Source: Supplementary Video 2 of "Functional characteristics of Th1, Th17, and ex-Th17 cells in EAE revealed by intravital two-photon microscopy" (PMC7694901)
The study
The authors differentiate myelin-specific mouse T helper cells in culture, transfer them into Rag2-/- mice to induce experimental autoimmune encephalomyelitis (EAE, a model of multiple sclerosis), and examine disease course, cytokines, T cell motility and effects on astrocytes.

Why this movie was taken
It is one of three example videos used to compare motility between T helper populations. Th1-skewed 2d2.RFP cells (MOG-specific receptor, ubiquitous red fluorescent protein) were transferred, and the inflamed CNS of a living recipient was imaged by two-photon microscopy at the peak of disease. Red marks the transferred cells; nothing else is labelled. Single panel: a 3D view, smoothed and cropped in Imaris, with a white bounding box and grid added by the software. Imaged stacks were 300 x 300 x 72 µm. Scale bar 50 µm. The printed clock (h:min:s.ms) runs from 0:00:00 to 0:19:07; distinct frames appear to be roughly 30 s apart.

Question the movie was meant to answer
How do transferred Th1 cells behave within inflamed CNS tissue, in terms of speed, straightness of path and displacement?

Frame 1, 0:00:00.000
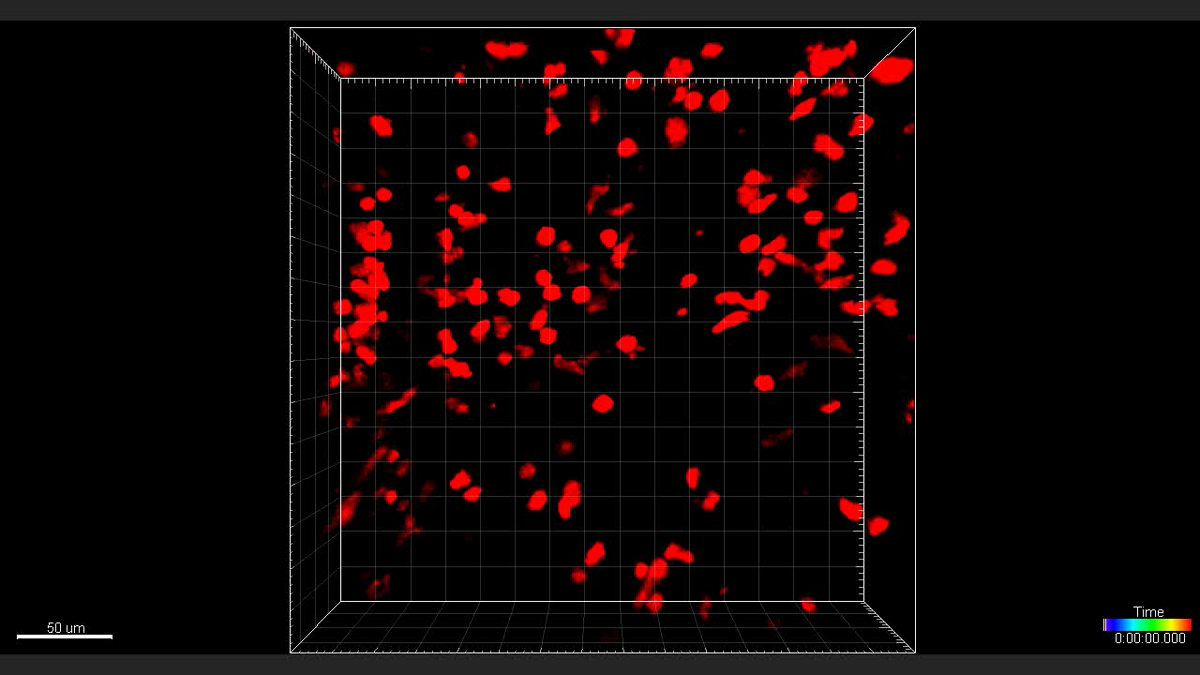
Th1 cells have heavily infiltrated the CNS of a mouse at peak EAE, with roughly a hundred RFP-bearing cells in this small volume. Each carries the 2d2 receptor, which recognises a peptide of the myelin protein MOG. Because the Rag2-/- host makes no T or B cells of its own, these transferred cells and their progeny drive the adaptive attack. In EAE generally, such cells cross inflamed vessels, crawl by actin-driven amoeboid movement, and slow or stop when antigen-presenting cells display myelin peptide. That contact reactivates them to release cytokines such as IFN-γ, which act on macrophages, microglia and astrocytes. Those partners, the vessels and the myelin are all unlabelled here, so the movie probes behaviour through motion alone: speed, straightness and displacement.

The cells already show mixed shapes. Many are compact and round, about 10 µm across, as expected of paused or antigen-engaged cells, while others are stretched to about 20 µm or bent, as crawling cells usually are. They are spread unevenly, perhaps reflecting perivascular cuffs or local antigen presentation, but the dense band along one side overstates the crowding: part of it repeats cells at a common offset of about 22 µm, as tissue movement during scanning would do. Fainter cells may simply lie deeper. One frame cannot establish who is moving; the coming frames test whether shape predicts motility.

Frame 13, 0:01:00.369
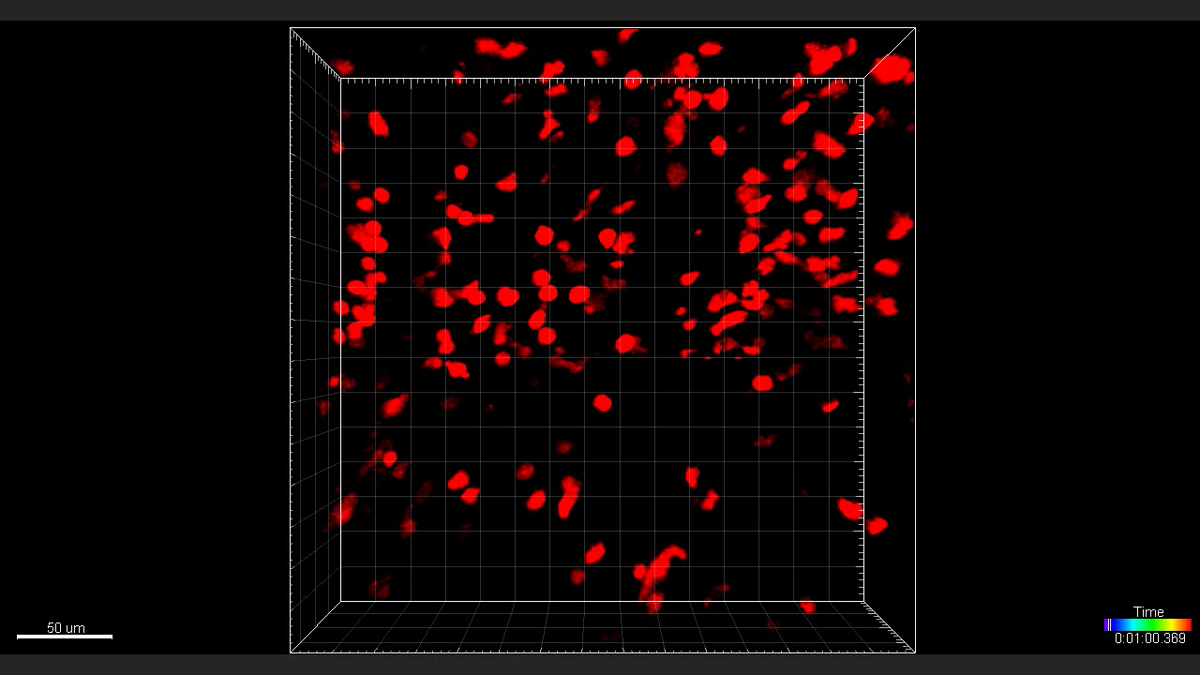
Most Th1 cells hold their ground over this first minute, while some remodel their shape or slide. Compact round cells in the middle of the field shift by no more than about 2 µm. That fits paused cells, perhaps held by integrin adhesion or by contact with antigen-presenting cells, although neither partner nor signalling is visible.

Other cells keep working their actin cortex: on the left, a short cell butting against a round one has stretched into a rod, a cell near the upper left edge has lengthened, and a stretched one lower down has become more compact. Shape is only a partial guide to motility. An elongated cell near the upper right slides about 5 µm down and left along its own axis, but another, the stretched cell right of centre, stays largely in place. A minute is too short to separate arrest from a brief pause.

The extra bodies at upper right are probably not arriving cells: several look like displaced copies of neighbours and end along one straight line, suggesting tissue movement during scanning. The dense left-hand band thins as its own repeated bodies vanish, which is not departure.

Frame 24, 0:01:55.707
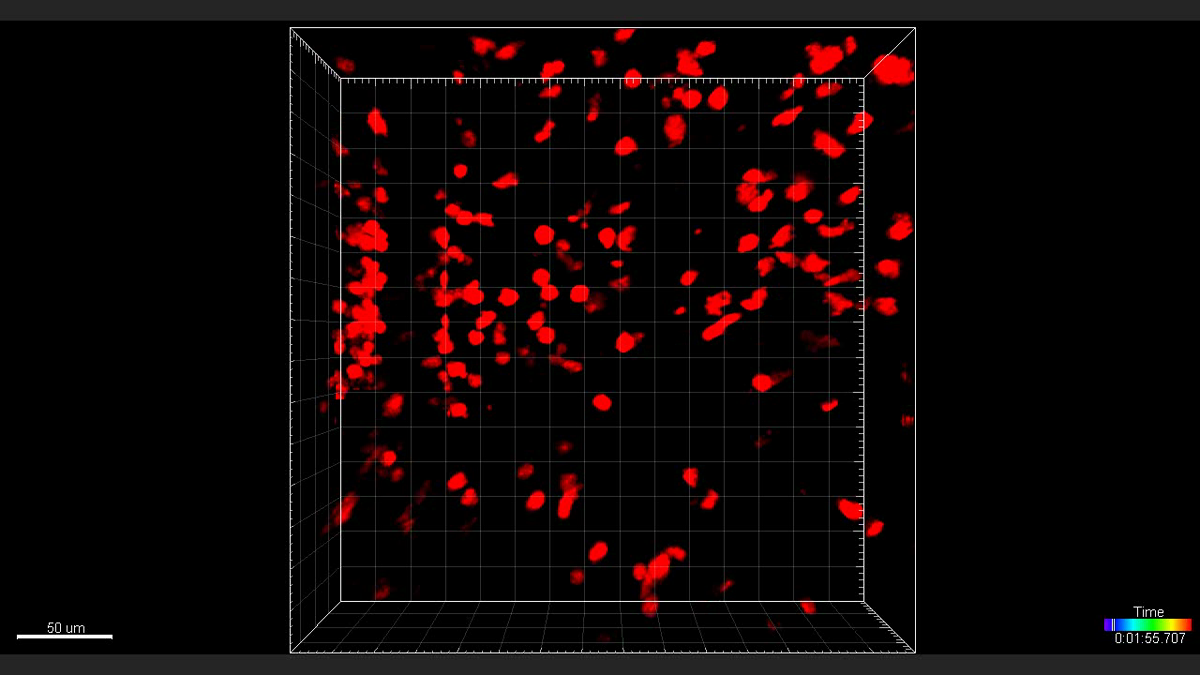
Most Th1 cells remain confined for a second minute. The round cells in the middle keep the same neighbours and shift by only about 2 µm, which makes a momentary pause less likely, though two minutes still cannot establish stable arrest. Adhesion or antigen contact could hold them, as could tight surrounding tissue; motion alone does not distinguish these.

Two elongated cells on the right do move: the upper-right cell continues about 5 µm down and left, and the stretched cell right of centre slides about 5 µm the same way. Sharing a heading and pace could mean two crawlers on parallel paths, or tissue carrying both, but fixed round neighbours argue against drift of the whole field.

A three-pronged cell near the upper middle has shortened into a rod, fitting actin-driven probing. A round cell right of centre keeps a faint extension, but it has shifted from the lower to the upper side. A process swinging round the cell could do this, as could a faint second cell passing at another depth.

The dense left-hand band is probably not gaining cells: several new bodies there repeat neighbours at a common offset of about 20 µm, again suggesting tissue movement during scanning. The surplus bodies at upper right have meanwhile largely vanished, so they were not arrivals.

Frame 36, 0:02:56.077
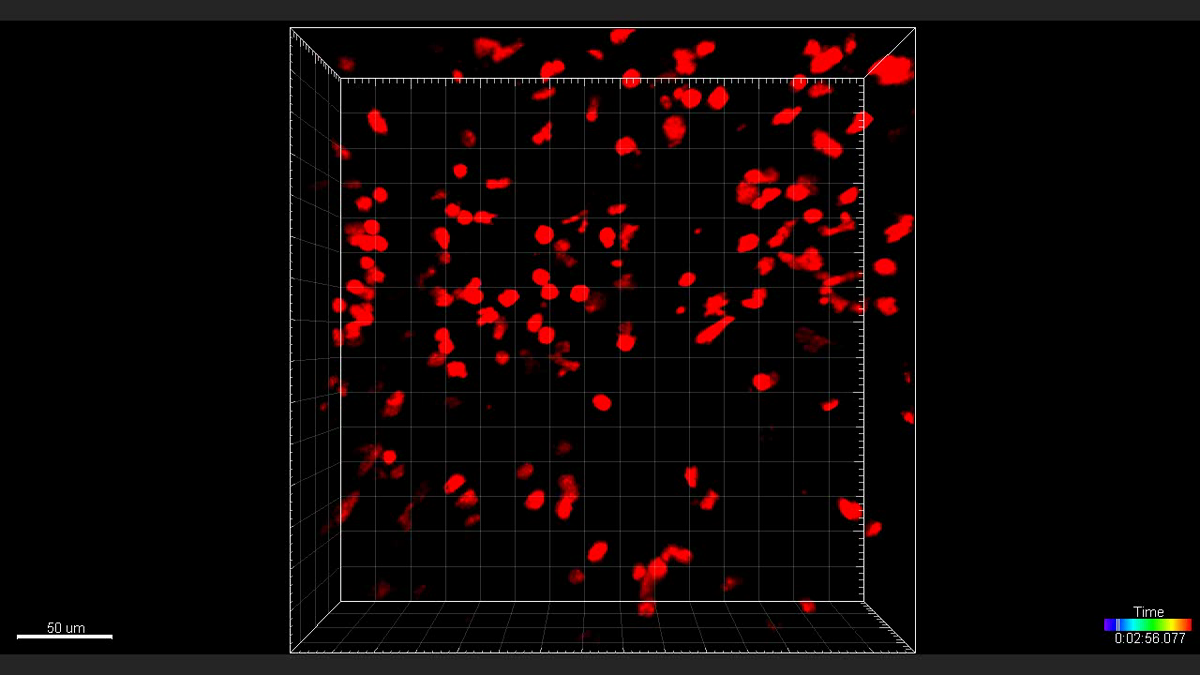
The Th1 population stays largely confined into a third minute, so for many cells this now looks like sustained arrest rather than a brief pause. The round cells in the middle keep the same neighbours, and most have shifted by no more than about 2 µm. Crawling Th1 cells in inflamed spinal meninges at peak disease average about 5 µm each minute (PMC6813462). Persistent adhesion or antigen contact would explain the arrest, but so would dense surrounding tissue.

A minority shift or remodel. A cell in the upper left has thinned into a rod and moved about 4–5 µm leftward, as an early crawl would look. The stretched cell right of centre slides another 4 µm or so down and left along its long axis, while the upper-right elongated cell, which had been sliding the same way, stops.

The faint signal beside the round cell right of centre now sits on its upper edge, having moved from below through the side within three minutes. A separate dim Th1 cell creeping past at another depth explains this better than a process repeatedly withdrawn and re-extended, though the two still overlap.

The left-hand band has resolved into separate round cells as its repeated bodies vanished, supporting tissue movement rather than Th1 cells leaving.

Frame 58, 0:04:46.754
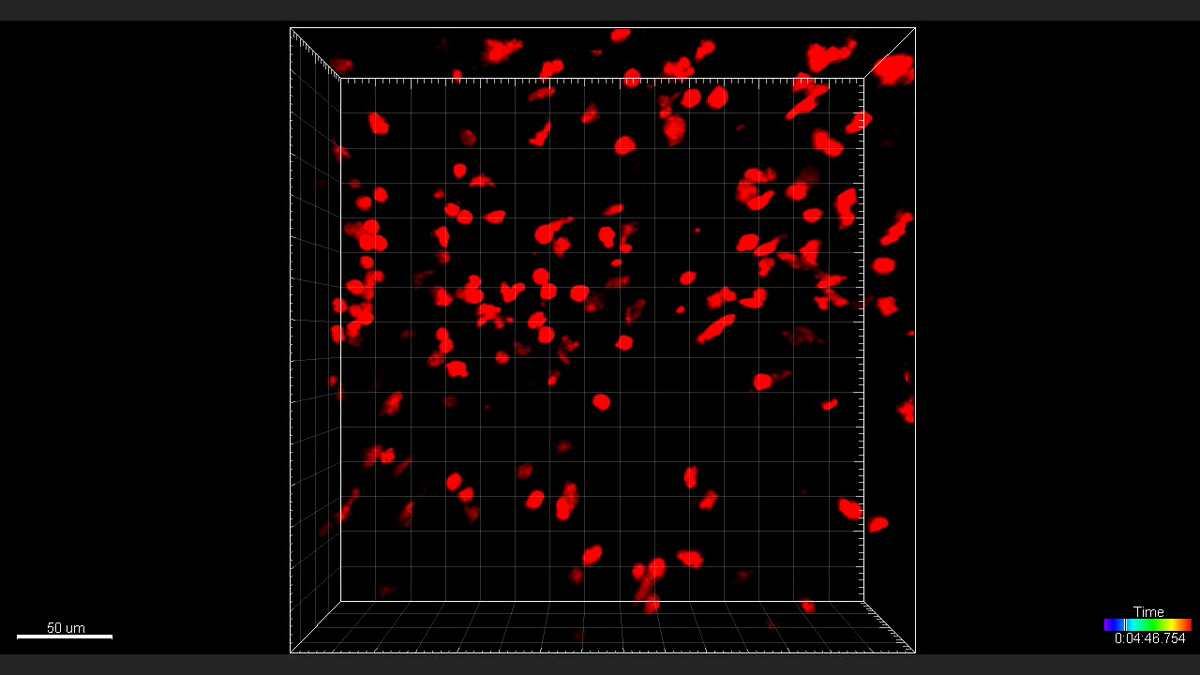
The Th1 population now separates more clearly into an arrested majority and a crawling minority. The round cells in the middle still keep their neighbours and lie within about 2 µm of their earlier positions, which strengthens the case for sustained arrest. Around them, a dim cell moves clear of the round cell right of centre and heads upward at about 9–10 µm/min, so the extension seen there was a separate cell passing by. In the upper left, two elongated cells each travel about 9 µm in opposite directions: one continues leftward, while the rod that had lain against a round cell pulls away to the right. Both average 4–5 µm/min, in the usual range for amoeboid T cell crawling, and their opposite headings rule out bulk drift. Because movers pass close to stationary cells, local tissue density alone is unlikely to explain the arrest; antigen contact or adhesion remain candidates.

The upper-right elongated cell reverses, retracing roughly 9 µm up and right over ground it had covered the other way. The stretched cell right of centre slides a little further down and left, then also turns back, leaving little net progress.

One round cell left of centre becomes lobed without travelling far, so round shape does not guarantee a quiet cortex. A thin cell also slides up against a round neighbour, though overlap in depth could mimic contact.

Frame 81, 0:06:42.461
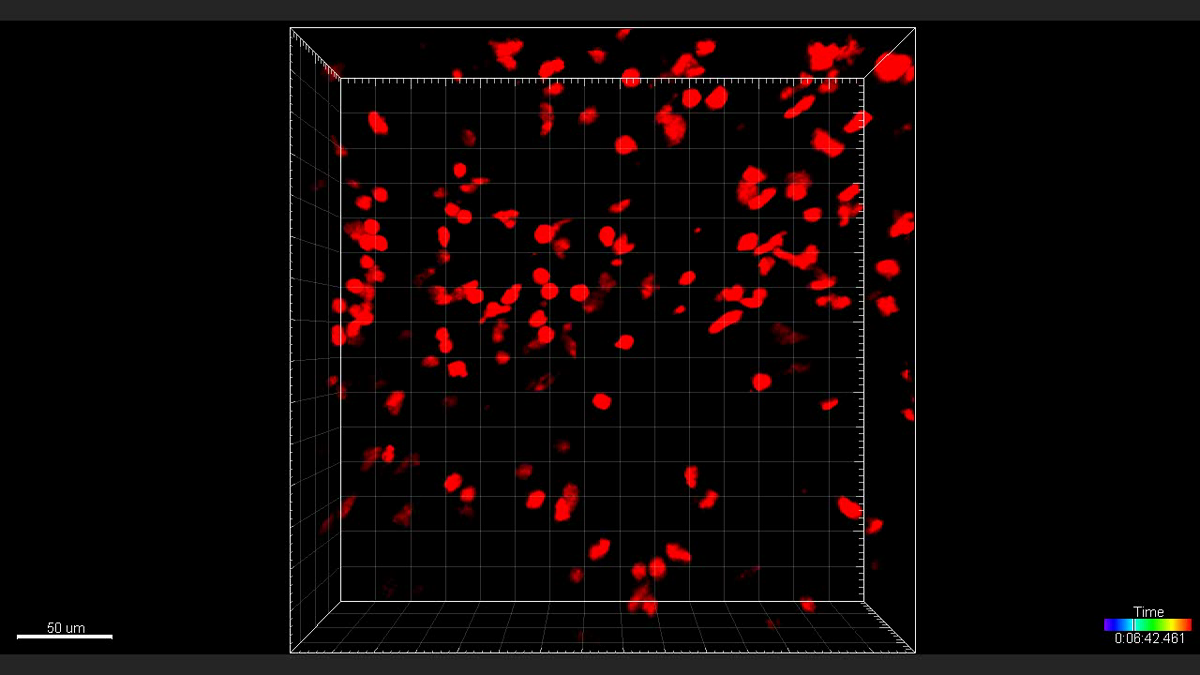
Most Th1 cells remain arrested: the round cells in the middle have now kept their places for nearly seven minutes, longer than a brief crawling pause. Around them, a minority moves in different directions, arguing against one shared directional cue or bulk tissue drift. The clearest mover, the faint crawler right of the central round cells, travels about 15 µm toward the top of the field, averaging 7–8 µm/min. An elongated cell near the upper middle bends as it advances about 8 µm, and the upper left-centre crawler gains about 6 µm more to the right.

Two elongated cells on the right shuttle rather than advance. The stretched cell right of centre slides about 6 µm up and right, back over the path it took during the first minutes. The upper-right cell goes a few micrometres further up and right and then begins to turn back. Each keeps its length and axis, so no rear retraction or new front is needed to explain the motion. They could be crawlers reversing along a track, or cells carried by a layer of tissue that moves to and fro.

Beside a stationary round cell, a thin one becomes compact, perhaps pausing to engage an unlabelled antigen-presenting cell, though a depth change could look similar.

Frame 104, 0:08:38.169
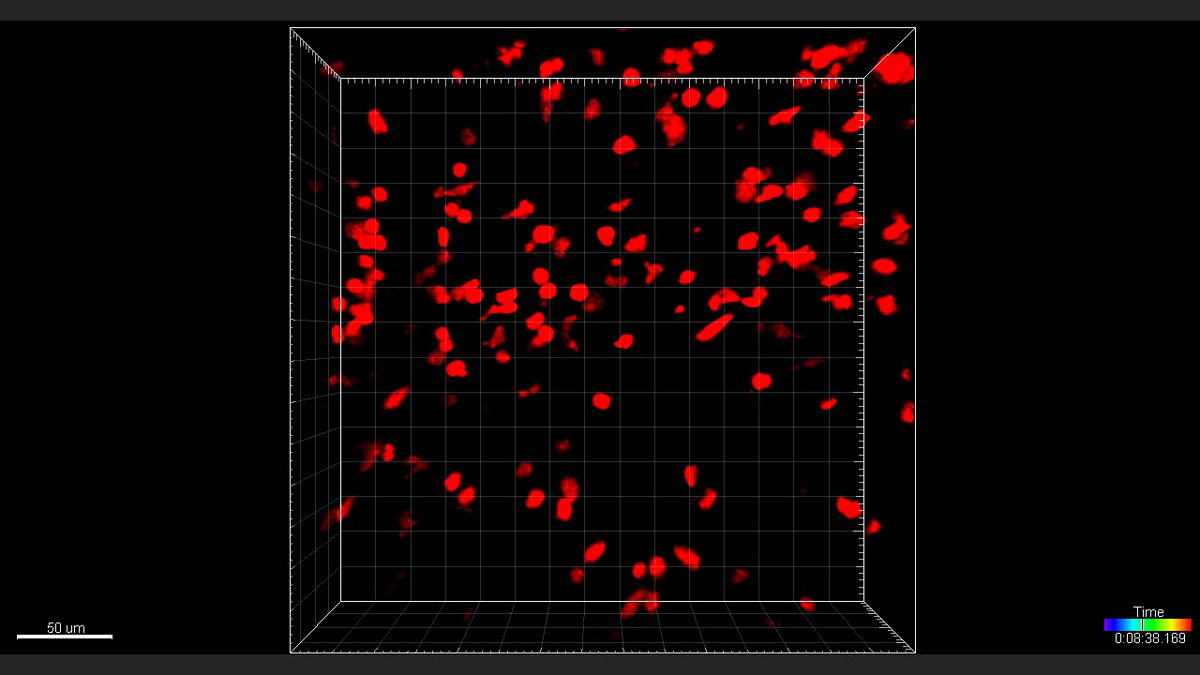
Th1 cells keep moving in small numbers around an arrested majority, whose central round cells have now held position for over eight and a half minutes. The two elongated right-hand cells turn back together: the upper-right cell slides about 10 µm and the stretched cell right of centre about 7 µm, both down and left, undoing their last move. Two cells more than 100 µm apart reversing along the same axis with little change of shape suggest tissue moving at their depth at least as much as independent crawling, although round neighbours in projection stay still.

True crawling is clearer elsewhere. An irregular cell beside a stationary round cell draws in its projections and separates by about 7 µm, suggesting that apparent contacts between Th1 cells need not hold them. The faint crawler to its right, having slowed to about 4 µm/min, now branches, perhaps because competing actin-rich protrusions are exploring different routes. The upper left-centre crawler gains about 9 µm more, keeping its heading for several minutes.

In the dense right-hand group, one cell retracts a long process as a neighbour closes in; their overlap could be in depth only. Reversals and these varied headings would limit displacement relative to momentary speed.

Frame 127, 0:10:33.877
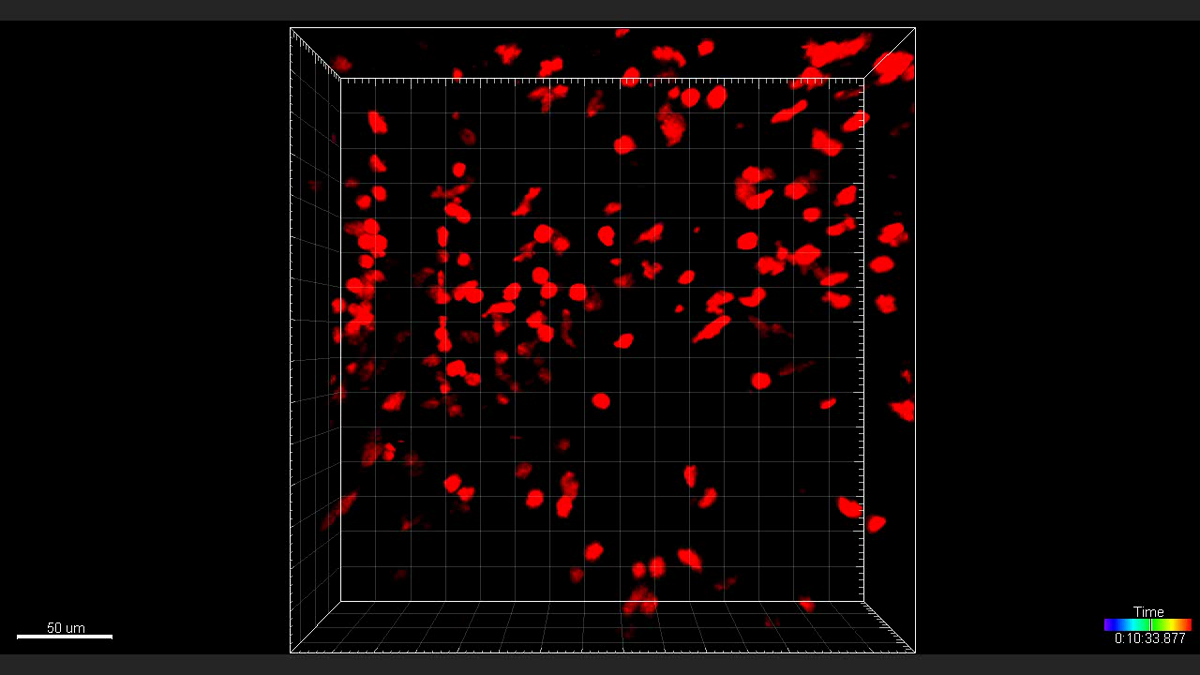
Th1 cells keep switching between arrest and crawling, and one compact cell shows that transition. This cell, right of the central round group, stretches into a rod within the first minute and then gathers toward its leading end. It gains about 10 µm overall, averaging roughly 5 µm/min, which fits polarisation with front protrusion followed by rear contraction. Its compact starting shape was therefore not lasting arrest.

Other movers lose pace. The faint branched crawler stays branched with almost no net progress, supporting the idea that competing protrusions stall it. The two shuttling cells on the right reach the lower-left end of their range within the first minute and then both start back, ending within about 3 µm of where they began; turning in the same minute again hints at a shared cause. The upper left-centre crawler advances about 5 µm and turns more steeply upward, lowering path straightness. The central round cells remain fixed beyond ten minutes, still consistent with antigen contact or adhesion.

The many small bodies on the left appear together at the end, some in an abrupt vertical line, and repeat cells above them at one offset, so tissue movement during scanning is likelier than recruitment.

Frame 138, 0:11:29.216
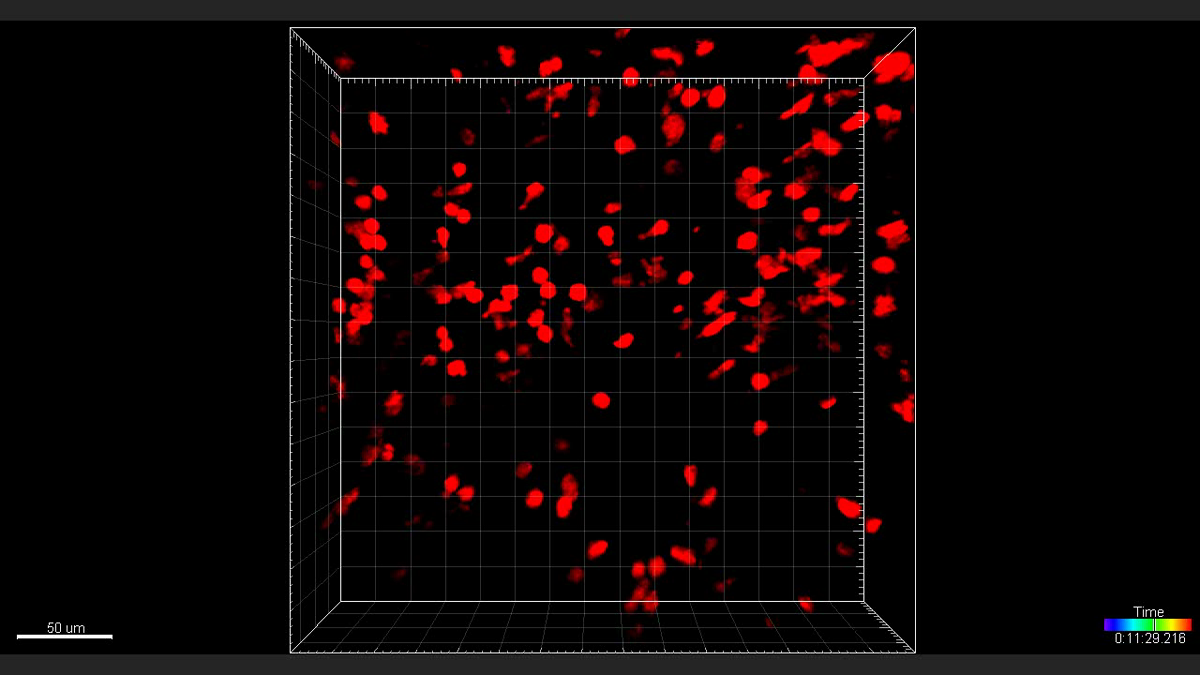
Th1 cells remain divided between a fixed majority and a few crawlers, two of which now look distinctly polarised. The compact cell that began moving earlier carries a rounded front and a thin tail, and its body gains about 4–5 µm. The upper left-centre crawler likewise gathers its body forward by about 6 µm, leaving a narrow rear. These tails resemble uropods, which in crawling T cells are the last part pulled forward by myosin contraction, though no molecular marker confirms this.

The two shuttling cells on the right continue back up and right together, by about 6 µm for the upper one and 3 µm for the stretched one, with no such body-and-tail form. Their motion therefore still looks more like being carried to and fro than like polarised crawling. The faint branched cell makes no clear progress. The central round group stays fixed beyond eleven minutes, so sustained arrest coexists with active crawling nearby.

The extra bodies on the right are probably neither divisions nor arrivals: several repeat cells above them at the same roughly 24 µm offset, as tissue movement during scanning would cause. Those on the left have mostly vanished, supporting the earlier reading.

